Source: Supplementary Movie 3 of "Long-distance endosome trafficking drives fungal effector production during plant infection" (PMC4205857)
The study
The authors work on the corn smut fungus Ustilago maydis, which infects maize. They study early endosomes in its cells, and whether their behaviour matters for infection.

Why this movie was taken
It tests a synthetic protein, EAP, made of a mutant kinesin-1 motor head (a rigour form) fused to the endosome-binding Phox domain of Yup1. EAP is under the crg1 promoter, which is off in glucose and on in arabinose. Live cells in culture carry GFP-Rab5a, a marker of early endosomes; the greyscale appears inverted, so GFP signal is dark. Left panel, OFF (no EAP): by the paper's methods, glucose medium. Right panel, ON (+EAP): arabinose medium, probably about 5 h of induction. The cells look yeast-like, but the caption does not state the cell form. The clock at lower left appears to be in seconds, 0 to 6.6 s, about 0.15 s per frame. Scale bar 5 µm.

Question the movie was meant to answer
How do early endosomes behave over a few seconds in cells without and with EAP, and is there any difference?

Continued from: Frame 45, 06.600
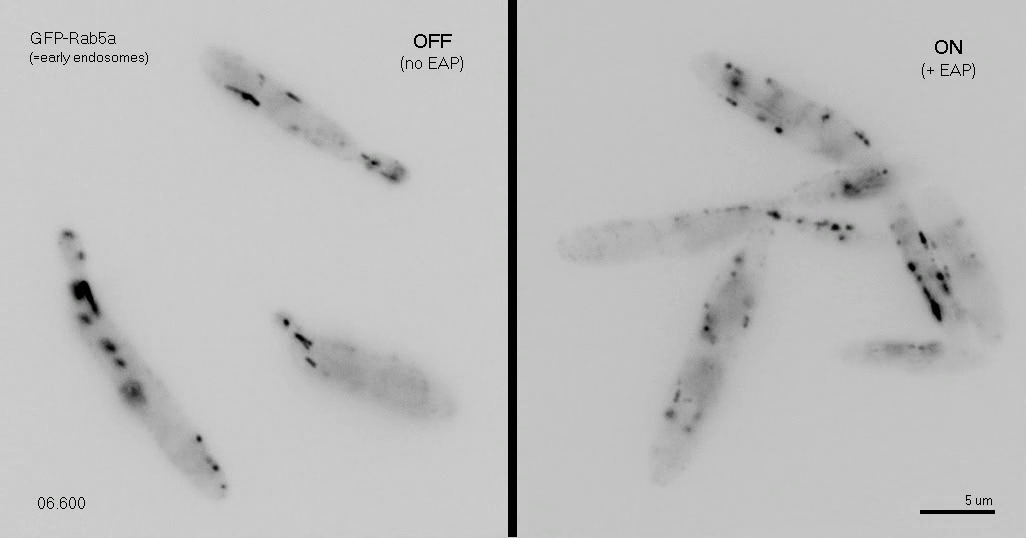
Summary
In *Ustilago maydis*, early endosomes carrying GFP-Rab5a are known to be moved both ways along microtubules by kinesin-3 and dynein (PMC4148197). Without EAP, endosomes ran in opposite directions along the same stretch of cell by 1.05 s, mostly at 1 to 3 µm per second, too fast and directed for diffusion. Some appeared to pass one another (lone cell, 1.5 s; bent cell, 3.75 s); in another encounter (bent cell, 1.5 s) passing and reversal could not be told apart. Endosomes also paused and restarted: a polar endosome in the upper cell set off by 3.75 s, and one in the bent cell nearly paused at 3.75 s and ran on by 4.05 s. Endosomes gathered at bud necks, but these clusters kept exchanging members with bud and mother, from 1.05 s to 6.45 s.

With EAP, Rab5a-positive endosomes were still present, but rows of puncta and dense groups kept their places from 0 to 6.6 s. About 70% of endosome positions were still occupied to within 0.2 µm after 4.5 s, against 5 to 17% in the three OFF cells. EAP's Phox domain probably holds the endosome while its rigour head stays locked on the microtubule. Neither microtubules nor motors were visible, so this tethering is inferred.

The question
Without EAP, early endosomes move rapidly both ways, pause, restart and rearrange within seconds. With EAP, they stay present but nearly all that can be followed stand still. The movie answers the question clearly for these few cells: comparing 0, 1.5, 3.0, 4.65 and 6.6 s, the pattern changes repeatedly in the OFF cells and is almost unchanged in the ON cells. It only partly supports EAP as the cause, because the medium also differs between panels, and it does not show the mechanism. Another movie of the study, of an EAP-expressing hypha, shows kinesin-3-GFP still travelling at about 1.6 µm per second while the endosome cluster stays still, which favours tethering over general motor failure. Small movements, endosomes out of focus and runs rarer than one in several seconds could be missed. Brightness in the OFF panel also jumps (for example at 2.25 s) and ON puncta fade, so changes in size or darkness are unreliable; positions are not affected. Infection is not tested.

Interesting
First, the lone OFF cell's endosomes shift toward the bud base, leaving few resolved in the mother by 6.6 s. Transport may be briefly biased toward growth. I am moderately sure of the shift, less of the bias, because endosomes also leave focus, the panel dims, and one moves back into the mother at the end. Longer volume imaging with labelled microtubule plus ends would test it.

Second, the large and ring-like endosomes of the bent OFF cell (3.0 and 6.45 s) are probably not evidence of larger compartments. Rings sharpened into compact bodies, and a compact body spread into a ring, with little change in total signal, as focus change would give, and display saturation enlarges the rest. Whether arrest keeps endosomes small by reducing encounters and fusion is therefore open. Electron microscopy in matched medium could measure size, and content mixing could measure fusion.

Third, the ON rows barely shift, so any microtubules beneath them are probably not sliding or bending much, although microtubules bend laterally in hyphae of this fungus (PMC4895713). Rigour heads might stabilise or bundle tracks. I am sure of the stillness, not its cause. Imaging labelled tubulin with and without EAP would test this.

